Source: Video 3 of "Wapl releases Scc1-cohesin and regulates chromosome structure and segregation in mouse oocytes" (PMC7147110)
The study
Cohesin complexes hold sister DNAs together and fold the genome; in somatic cells Wapl releases cohesin from chromosomes. The authors delete floxed Wapl with Zp3-Cre in growing mouse oocytes, after meiotic DNA replication and recombination, and test what Wapl does in oocytes.

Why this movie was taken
It is an additional example of a live Wapl∆/∆ oocyte going through the first meiotic division; Video 1 is the Wapl fl/fl control and Video 2 another Wapl∆/∆ example. Germinal vesicle-stage oocytes were injected with mRNAs for H2B-mCherry (magenta, chromosomes) and 2×EGFP-CENP-C (green, centromeres), then IBMX was washed out 2 h later to resume meiosis. The grey image appears to be transmitted light (not stated). Single panel, confocal, 63× water objective; stacks of 11 slices 2 µm apart were taken every 20 min, with chromosome tracking. Playback is 5 frames/s; some file frames are repeats. No clock or scale bar is visible in the frames seen.

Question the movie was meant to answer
How do chromosomes behave during the first meiotic division in an oocyte without Wapl?

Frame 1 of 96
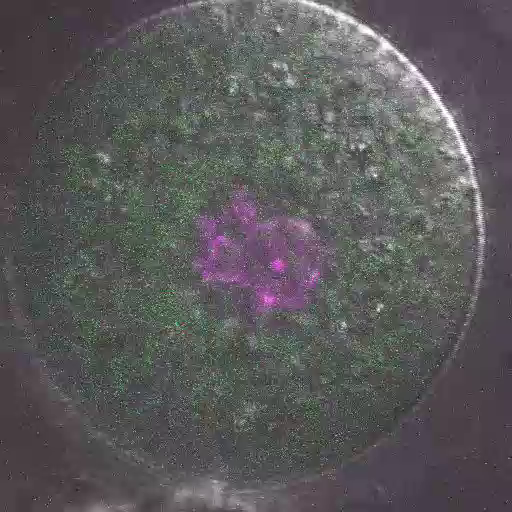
This is a fully grown mouse oocyte arrested late in prophase I, with its maternal genome already replicated and recombined. The oocyte normally carries 20 bivalents, each a pair of homologues linked by crossovers and by Rec8 cohesin along the sister arms. In normal meiosis I, the bivalents condense after nuclear envelope breakdown, a spindle assembles and aligns them, and separase then cleaves arm cohesin so that homologues part, one set going into a small polar body. Cohesin protected near centromeres keeps sisters paired for meiosis II. Wapl was deleted only during oocyte growth, so the movie asks what happens when cohesin made and loaded earlier can no longer be released by this route; extra cohesin might alter chromosome structure, or delay or disturb segregation.

The oocyte is still at or very near the germinal vesicle stage. H2B-mCherry marks diffuse, web-like chromatin spread through a nucleus-sized central region, with a couple of compact foci, probably heterochromatin, and no separate bivalents. The oocyte is one round cell with no polar body visible in this view. EGFP-CENP-C does not yet show distinct centromere spots above the grainy cytoplasmic signal, perhaps because little protein has been made from the injected mRNA. Whether the nuclear envelope is still intact cannot be judged here.

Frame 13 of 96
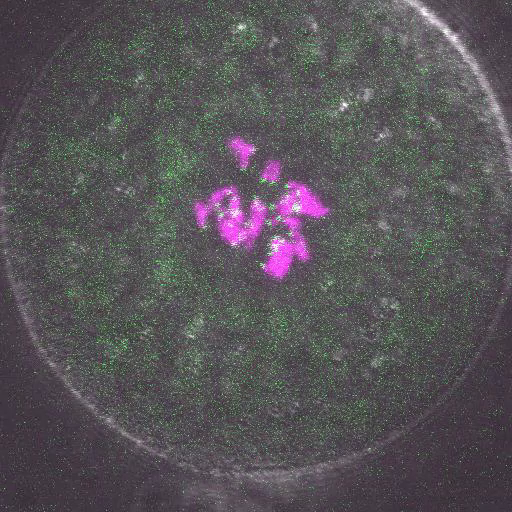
The oocyte has resumed meiosis and entered prometaphase I. At first its chromatin keeps the prophase pattern, wrapped as a shell around what is probably the nucleolus, with a smaller ring beside it, so the earlier "web-like" description is better read as perinucleolar chromatin. The H2B-mCherry-marked chromatin then collapses abruptly into dense, bright masses, probably as rising CDK1 activity drives condensin-dependent condensation and nuclear envelope breakdown.

Afterwards, more slowly, the mass loosens into separate blocks, probably single bivalents or small groups. EGFP-CENP-C spots appear with condensation, perhaps because cytoplasmic protein now reaches the centromeres or because they have compacted. Many spots sit on the inner sides of the blocks, arms pointing outward. In other mouse oocytes, microtubules gathering around chromosomes spread them over a central ball; that may be happening here, though microtubules are unlabelled.

Condensation and individualisation thus proceed without Wapl. Homologue attachment cannot yet be judged.

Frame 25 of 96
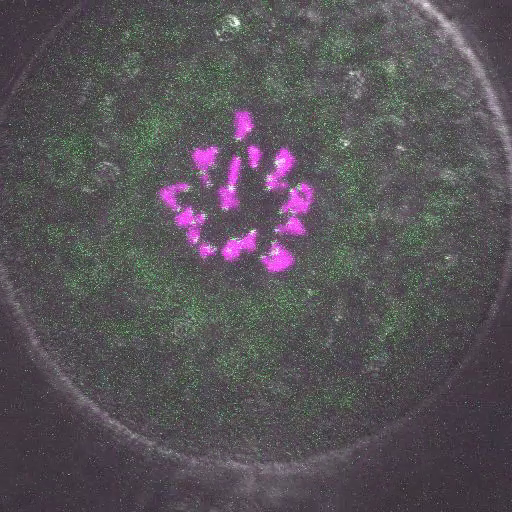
The oocyte is still in prometaphase I, and its chromosomes have moved from a clumped cluster to the surface of what is probably a microtubule ball or early spindle. The clumps first loosen into separate H2B-mCherry-marked bodies, which then move apart gradually into an open ring with a mostly empty centre, one elongated body and an adjoining block still lying inside it. The cytoplasmic EGFP haze meanwhile clears from a round zone enclosing all the chromosomes and gathers into a faint rim around it, with a radius close to half that of the oocyte. Such a zone would fit a spindle that excludes organelles; in other mouse oocytes mitochondria surround the spindle (PMC6959240).

EGFP-CENP-C spots mostly face the interior while the arms point outward. In other mouse oocytes chromosomes travel along the surface of the round spindle to the rim of its future equator, the prometaphase belt (PMC12457643), which this ring resembles.

A metaphase plate seen end-on could also look ring-like, but the uneven ring and inward-facing centromeres fit the belt better. No directed separation into two sets is visible, so anaphase has not begun. Without Wapl, chromosomes can thus still individualise and spread. Overlap prevents a reliable count, so intact bivalents cannot be distinguished from separated homologues.

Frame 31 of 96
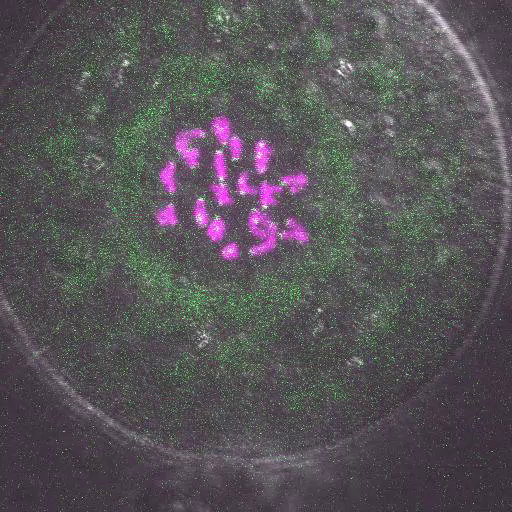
The chromosomes are leaving the prometaphase belt and moving into the spindle, where some bivalents now seem to be pulled from both sides. The open ring gradually closes as bodies enter its centre, leaving a looser, more evenly filled group. Several bodies become elongated and lie roughly parallel, with EGFP-CENP-C spots at or near opposite ends instead of only facing inward. This suggests that the homologues' kinetochores are beginning to attach to opposite poles, with chiasmata and arm cohesin resisting the pull.

Roughly 17 bodies can be separated, closer to 20 bivalents than to 40 single homologues. Together with the paired-end centromeres and a ring-shaped body, this suggests that many homologues remain joined without Wapl, although overlap could still hide some singles. Other bodies stay curved or tilted and no plate has formed, so alignment is incomplete. There is no sign of anaphase.

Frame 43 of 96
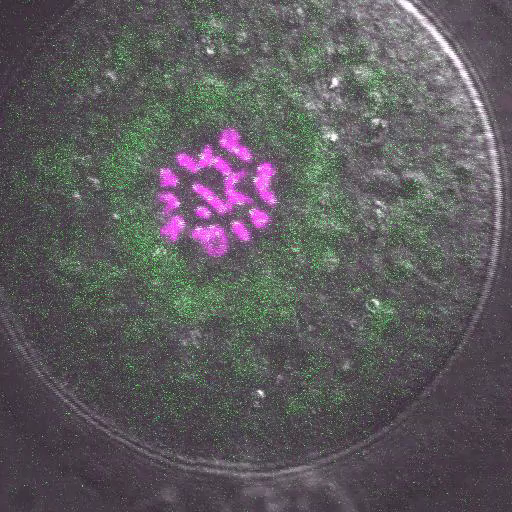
The oocyte is drawing its bivalents inward, in late prometaphase I or in a metaphase array viewed at a steep angle. The chromosome group contracts gradually by roughly a quarter in width, without splitting, and outlying bodies rejoin their neighbours. A long, curved body at the edge bends into a hook and then moves in against the group. Such congression probably reflects growing kinetochore–microtubule attachment together with compaction of the unlabelled spindle.

Many bodies are now short rods sharing a similar tilt, several with EGFP-CENP-C at or near their ends, which supports the earlier idea of homologues being pulled toward opposite poles. One ring-shaped bivalent persists throughout, as expected if crossovers near both ends are held by arm cohesin. About 15 bodies can be resolved, fewer than before because they now overlap, so this does not mean chromosomes were lost. No edge-on plate or anaphase is visible: without Wapl, homologues largely appear to stay linked while they congress.

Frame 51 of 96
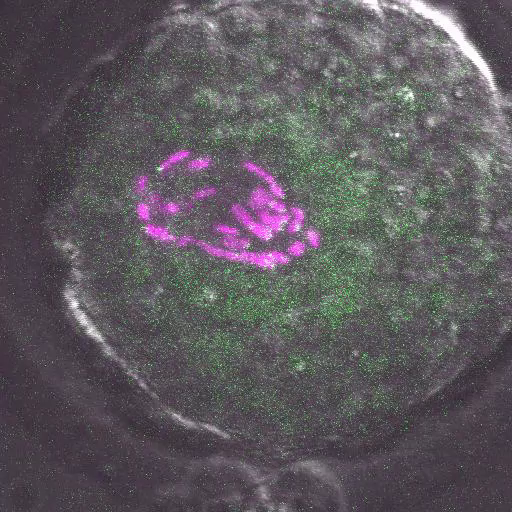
The oocyte has now entered anaphase I, and its homologues separate in a disorderly way. At first the bivalents only pack closer, and the ring-shaped one stays closed, so arm cohesin and chiasmata still hold. Then, fairly abruptly, the ring disappears and the group spreads into roughly 28 smaller bodies, too many for 20 intact bivalents. Such near-synchronous release fits separase cleaving arm Rec8, so separation evidently does not need Wapl. Whether the bodies are homologues or include single chromatids cannot be told.

By the next time point the chromosomes form a sparse group and a denser one, with elongated bodies strung between them along the probable spindle edge. These may be laggards or bridges held by residual cohesin or entangled DNA, though chromosomes overlapping in a row could look similar, and the control is needed to judge this. The oocyte surface has become irregular, probably from actomyosin contraction as cytokinesis begins, but no polar body is visible.

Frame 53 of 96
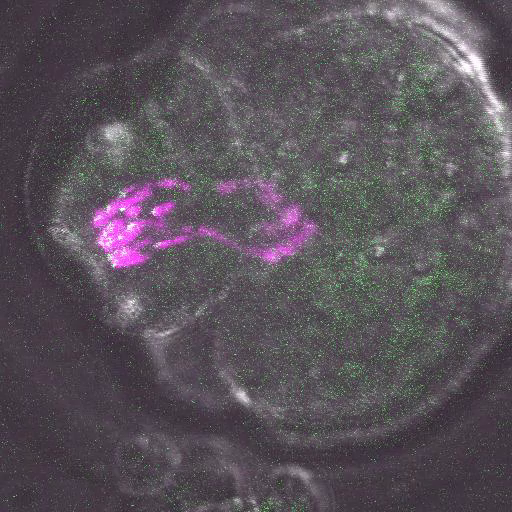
The oocyte has reached late anaphase I and begun cytokinesis within one acquisition interval. One chromosome set now sits in a large cortical bud, whose boundaries curve inward toward the spindle midzone, where the actomyosin ring is probably closing. The sets lie farther apart, and several EGFP-CENP-C spots lead on the outer side of the bud's set while arms trail, as expected if kinetochores are pulling homologues poleward.

A thin H2B-mCherry strand still runs between the sets through the neck, and stretched bodies trail above it. In the study's Wapl fl/fl control, sets this far apart have an empty gap between them. This supports the earlier suspicion of lagging or bridging chromatin, probably from incompletely removed cohesin or entangled DNA, although end-to-end trailing arms could look alike. The bud set now looks denser, so the earlier sparse group was not evidence of unequal segregation; the fainter oocyte set may lie partly outside the imaged depth.

The bud is roughly 0.6 times as wide as the oocyte was, about twice the control's relative width. A likely reason is spindle position: in this view the chromosomes still lay near the oocyte's centre when the homologues came apart. In other mouse oocytes, slow spindle midzones make furrows cut deep into the cell and compromise this asymmetry (PMC7341875). The bud has not visibly sealed.

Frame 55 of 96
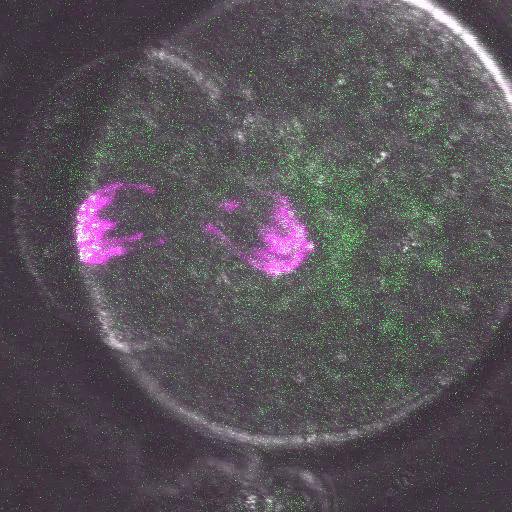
The oocyte is drawing its two chromosome sets apart and gathering in their trailing arms, and the chromatin link between them has given way. The outer edges of the sets move apart by only about a tenth, while their centres part by about a quarter, so much of the change is arms being pulled in behind the kinetochores. The outer set flattens into a crescent, with EGFP-CENP-C concentrated on its pole-facing side and arms trailing inward. The thin strand no longer crosses the midzone, leaving tapering arms that face each other across a gap. This favours a transient bridge, or overlapping trailing arms, over a permanent link. Residual cohesin or entanglements were probably removed, or the link pulled apart, although a very thin thread could go undetected. A small body near the inner set still lags.

The inner set is now compact and similar in extent to the outer one, supporting the idea that its earlier faintness reflected depth.

The oocyte has rounded up again, and its outline now runs almost unbroken along the outer set. The bud's fainter outer edge lies well beyond that set, and its inner edge curves in from both notches. The bud and oocyte therefore probably overlap along the viewing axis, as two nearly divided cells would. Sealing itself is not visible.

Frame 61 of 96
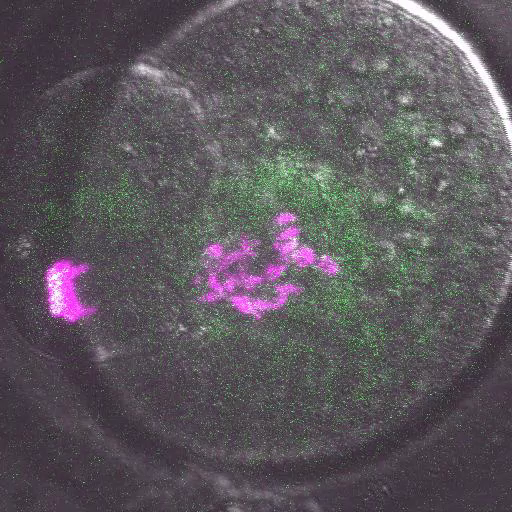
The oocyte is leaving anaphase I: the set it keeps is spreading into separate bodies, while the outer set compacts within the polar body. The lagging chromatin stays on the oocyte side and first forms an arc joined to the inner set. That set then loosens quickly into an irregular network of lumps, with no sign of decondensation into a nucleus. In the study's Wapl fl/fl control the retained set instead stays one compact band for over an hour after the homologues part. In other mouse oocytes, CDK1 activity rises again without an intervening S phase and a second spindle assembles, so this is probably the start of prometaphase II. The outer set keeps EGFP-CENP-C on its pole-facing side as its trailing arms shorten.

The polar body's edge can now be followed as a faint, almost complete circle: an outer arc beyond its chromosomes, and an inner arc curving from both notches across the oocyte. The oocyte's own outline runs through this circle, so the two cells probably overlap in the viewing direction. The polar body is unusually large, about 0.6 times the oocyte's width, and closure is still not visible.

EGFP-CENP-C spots are not resolved on the inner bodies, so paired sisters cannot be distinguished from single chromatids.

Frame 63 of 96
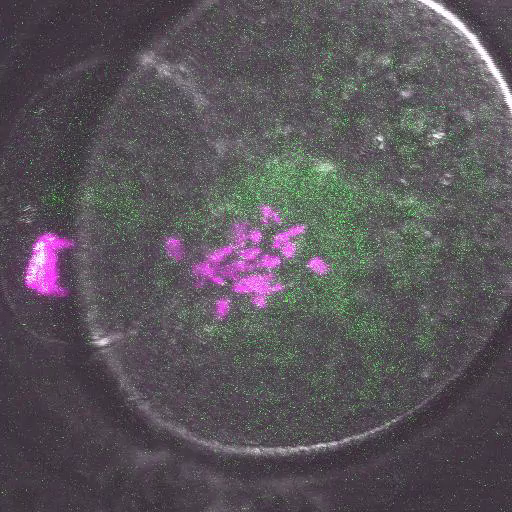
The oocyte's retained chromosomes are individualising again, probably as CDK1 activity rises and a second meiotic spindle begins to organise them. The joined network resolves into separate, compact H2B-mCherry-marked rods, many with a similar tilt, and at least three bodies lie apart from the main group. No decondensation into a nucleus is visible, which strengthens the reading of prometaphase II. The outliers may be dyads not yet gathered by the spindle, or single chromatids that lost centromeric cohesion too early. With EGFP-CENP-C spots still unresolved on them, the movie cannot tell which.

The other set remains a dense crescent with EGFP-CENP-C on its side away from the oocyte. It now lies wholly outside the oocyte's continuous, rounded outline but still inside the polar body's circle, consistent with the polar body shifting outward as a separate cell. The inward-curving lines persist more faintly and are probably the edge of the polar body where it overlaps the oocyte, so they do not show an open furrow. Abscission is still not proven.

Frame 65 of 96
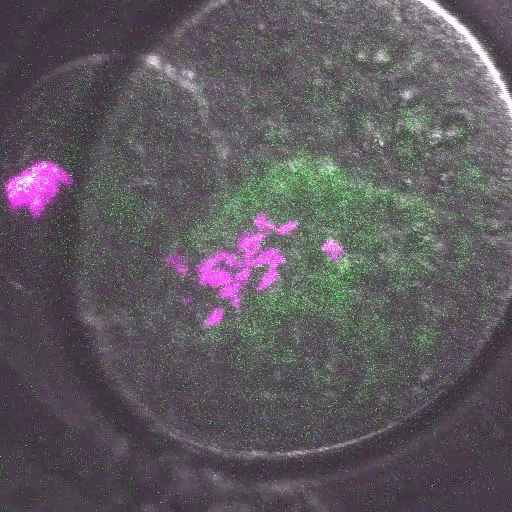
The oocyte's retained chromosomes are regrouping, but not all of them are being captured. The separate rods draw into a compact, branched cluster with loops and touching ends, probably as a second meiotic spindle gathers them. The earlier outliers remain apart: the one deepest in the oocyte moves farther from the cluster, and a small, faint H2B-mCherry body now lies near the other two. They may be dyads not yet attached, or single chromatids that lost centromeric cohesion early and cannot biorient. Their persistence slightly favours the second reading, but centromere pairs are still not resolvable, and the faint body could be partly out of focus. No plate has formed.

The polar body's set shifts along the oocyte surface and loses its crescent shape, becoming an irregular clump, while the oocyte's set barely moves. Such independent movement suggests the sets are no longer rigidly coupled by a spindle, consistent with the polar body sealing and shifting. One notch has faded and the other's inward line persists, so abscission remains unproven.

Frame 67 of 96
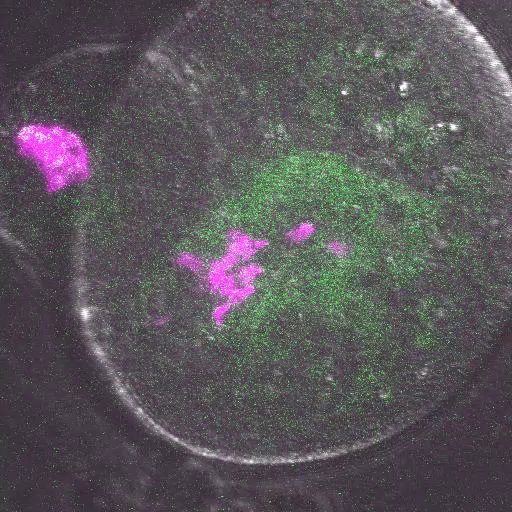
The oocyte is gathering most of its retained chromosomes into a narrower, elongated group, perhaps a rough metaphase II plate forming and seen partly edge-on. Within one acquisition interval the branched cluster loses roughly a third of its width, and one earlier outlier probably joins its end, so at least some strays can still be captured.

The traffic probably runs both ways. A bright body now lies free on the deeper side, where the cluster's deep-pointing tip ended before, so a chromosome has probably left the group as another joined. The older deep outlier stays beyond it, fainter and perhaps partly out of focus. On the other side remain a rod nearly touching the group and a small, faint H2B-mCherry body farther toward the cortex. If the spindle runs across the group, the strays lie toward opposite poles, as expected for single chromatids unable to biorient. Dyads with unstable attachments would look similar, and EGFP-CENP-C shows only a diffuse haze here, so the distinction stays open.

The polar body's set moves again, toward the oocyte boundary, and becomes broader and mottled. It may be loosening, or merely turning its flat face into view. Abscission remains unproven.

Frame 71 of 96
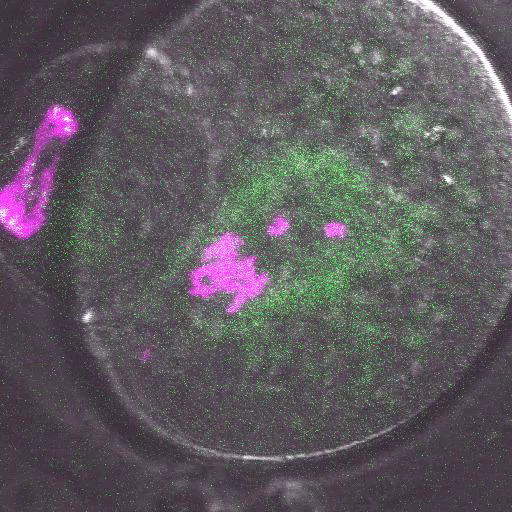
The chromosomes in the polar body are being stretched into two masses, while the oocyte still fails to gather all of its own. The polar body set first lengthens and opens gaps, then becomes a dumbbell at least one and a half times as long, with two dense ends joined by thin H2B-mCherry strands. EGFP-CENP-C specks lie at both ends and along the strands. A spindle in the polar body may be pulling chromosomes toward opposite poles while cohesin or entangled DNA holds them together, although sticky, deteriorating chromatin deformed by cytoplasmic movement could look similar.

In the oocyte, the rod beside the main group joins it, showing that capture continues. The group nevertheless broadens again instead of sharpening, so the narrow metaphase II plate suggested earlier was not stable or reflected the viewing angle. The nearer deep body disappears, perhaps by touching the group, and then stands apart again. Both deep bodies now lie at the inner border of a zone poor in cytoplasmic EGFP haze that extends from the main group. If that zone is the second spindle, as a similar one probably was in meiosis I, the strays sit near its deep pole. The faint body drifts farther toward the cortex. This fits prematurely separated chromatids, but dyads attached to one pole remain possible.

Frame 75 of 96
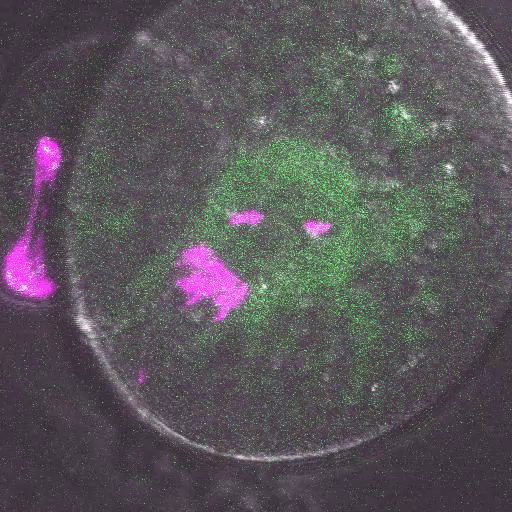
The polar body's chromosomes remain under tension or deformation, and the oocyte's still fail to form a stable plate. The dumbbell slides along the oocyte surface and lengthens by about a fifth as its paired H2B-mCherry links narrow to one main strand, without breaking. One mass is much larger, so this is not an even division. Residual cohesin or entangled DNA could hold the link, but stretching of sticky chromatin remains possible.

In the oocyte, the main group first opens into several lumps, then closes into a compact mass with finger-like arms toward the cortex. This suggests chromosomes rearranging in a second spindle, not anaphase. The nearer deep outlier comes almost into contact with the group, then separates from it again, as the group itself draws away. Such short-lived contact suggests an attachment that forms but does not hold. Both deep outliers become rod-shaped, by stretching or turning. The faint body drifts farther toward the cortex. Without resolved EGFP-CENP-C pairs, dyads and chromatids remain indistinguishable.

The oocyte boundary runs smoothly past the polar body, as between two separate cells, though abscission itself is not visible.

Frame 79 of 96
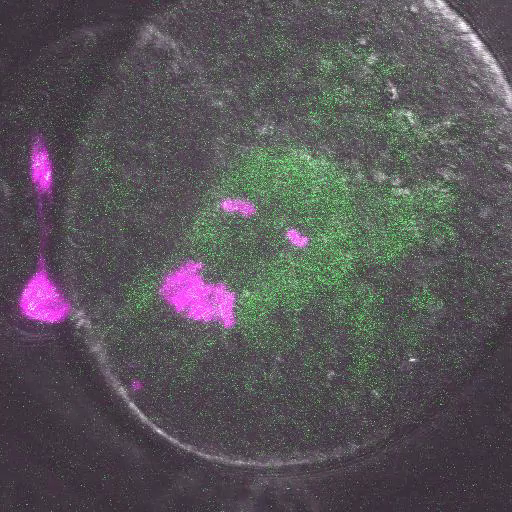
The oocyte is drawing its main chromosome group into a smoother, thicker band, but still leaves the same outliers behind. The finger-like arms facing the cortex withdraw into the mass first, and then its outline evens out. Chromosomes are probably still being rearranged in a second spindle, and nothing suggests anaphase. The two deep outliers move independently: the nearer one continues its retreat and nearly doubles its gap to the group, while the other drifts slightly toward it. The faint body stays near the cortex. With strays still on both sides of the band, premature separation into single chromatids remains a plausible guess. Unresolved EGFP-CENP-C keeps misaligned dyads possible.

In the polar body, the linked masses move farther apart, by roughly a sixth, and the H2B-mCherry strand thins and dims without visibly breaking. The larger mass tapers into the strand, as expected for chromatin under tension from a spindle or cytoplasmic movement. Persistent cohesin or entangled DNA could hold the link.

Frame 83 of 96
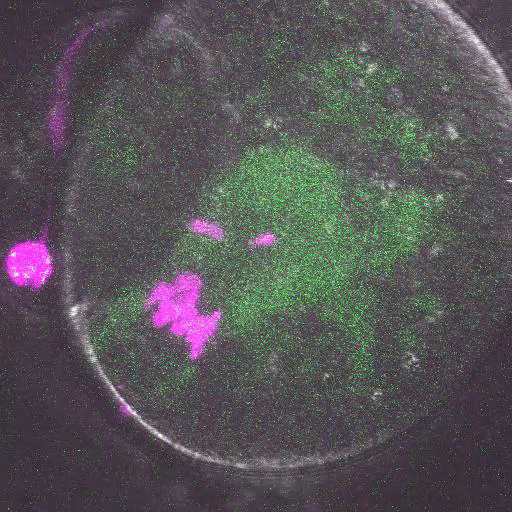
The polar body's chromatin is losing its shape, which weakens the earlier idea that a spindle is dividing it. The smaller mass first lengthens a little, then abruptly becomes a long, faint H2B-mCherry streak that curves along what is probably the polar body's edge. The larger mass rounds into a ball dotted with EGFP-CENP-C specks, while the streak shows no clear specks. Such uneven smearing better fits softened chromatin deformed by a changing or deteriorating polar body than kinetochore-driven separation. The link survives as a stub on the ball and fades beyond it; it may have broken or become too thin to detect.

In the oocyte, the smooth band reopens into lumps and projecting arms, so the recent tightening was temporary and no stable metaphase II plate has formed. Both deep outliers persist: the farther one keeps nearly the same distance, while the nearer one halves its gap to the group and then drifts back part of the way. These repeated swings without capture suggest attachments that do not last, although turning of the whole chromosome group could add to them. The faint body reaches the cortex, with a tiny speck beside it, probably a chromatin fragment or a poorly focused chromosome. Dyads and single chromatids remain indistinguishable.

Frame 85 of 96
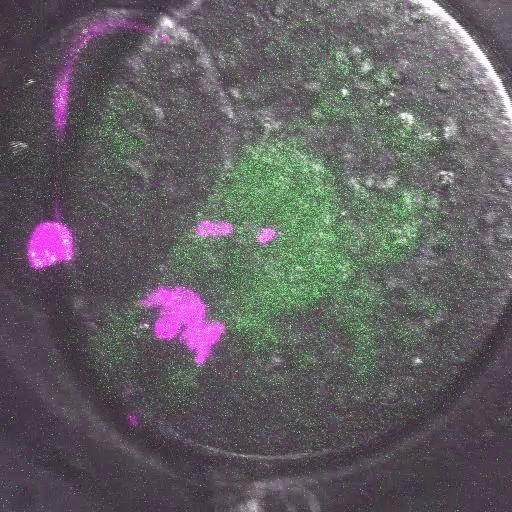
The polar body's chromatin is still being drawn out, and its link has probably not snapped. The H2B-mCherry streak brightens and reaches farther along the curved edge, ending in a small bright point near the oocyte boundary, while a very faint strand again runs from it toward the ball. The possible break noted earlier therefore looks more like thinning or a focus effect. The ball flattens into a dome, with EGFP-CENP-C specks now mainly on the flat face, opposite the streak. Centromeres pulled by microtubules could produce this polarity, which partly revives the spindle idea, but rotation or passive deformation of softened chromatin could too.

The oocyte still has no stable metaphase II plate: its main group rounds into a thick, bent mass with short lobes. The two deep outliers turn or change shape slightly but come no closer, and the faint body remains near the cortex. Their capture still appears stalled, without showing whether they are dyads or single chromatids.

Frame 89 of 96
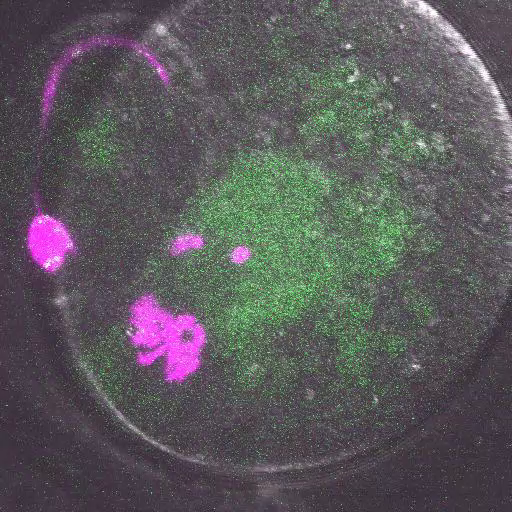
The oocyte's second spindle, if one is present, still cannot hold the chromosomes in a stable plate. The main group first fans out, sending finger-like arms toward the cortex, then draws some of them back, leaving two thick lobes and a chromatin-bordered gap. No separation into two sets is visible, so this is still rearrangement rather than anaphase. The deep outliers shift with the group and keep nearly the same spacing, which suggests shared cytoplasmic drift (or shifted image tracking) rather than capture. The faint H2B-mCherry body lies right at the oocyte's edge, then disappears, probably out of the imaged depth.

In the polar body, the chromatin link clearly persists, so it had not broken. The streak thins and its tip bends round into a hook, while EGFP-CENP-C specks now mark both ends of the larger mass. That loss of one-sided polarity, with such strong curvature, again weakens the spindle idea and favours softened chromatin drawn out along the polar body's edge, though rotation could rearrange the specks.

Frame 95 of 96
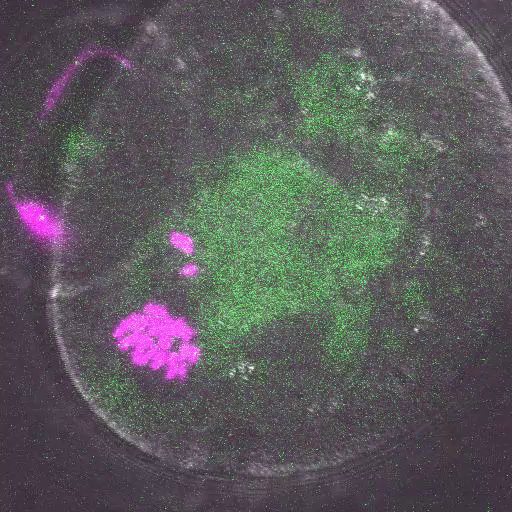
The oocyte ends the movie still holding its retained chromosomes condensed, with no anaphase II. Its main group rearranges from two lobes into a rounder rosette with short arms around the edge, which could be a metaphase II plate seen obliquely or an unaligned cluster. Mouse eggs normally arrest at metaphase II until fertilised. The smaller deep outlier steadily swings toward the other, halving their spacing and coming roughly a third closer to the main group. This movement is more than shared drift and may reflect microtubule contact, but neither outlier joins. Both still lie at the inner border of a zone poor in EGFP haze next to the main group, as expected if they remain near one spindle pole. Without resolved EGFP-CENP-C pairs, dyads and prematurely separated chromatids remain indistinguishable.

The polar body's larger mass lengthens into a tapered, blurred body and its streak shifts outward. Their H2B-mCherry link fades from view, through breakage, thinning or loss of focus. An inward line from the cortical notch is sharp again, probably the polar body's edge where it overlaps the oocyte, so it says little about sealing. Homologues separated without Wapl, but the cause of the strays stays open.

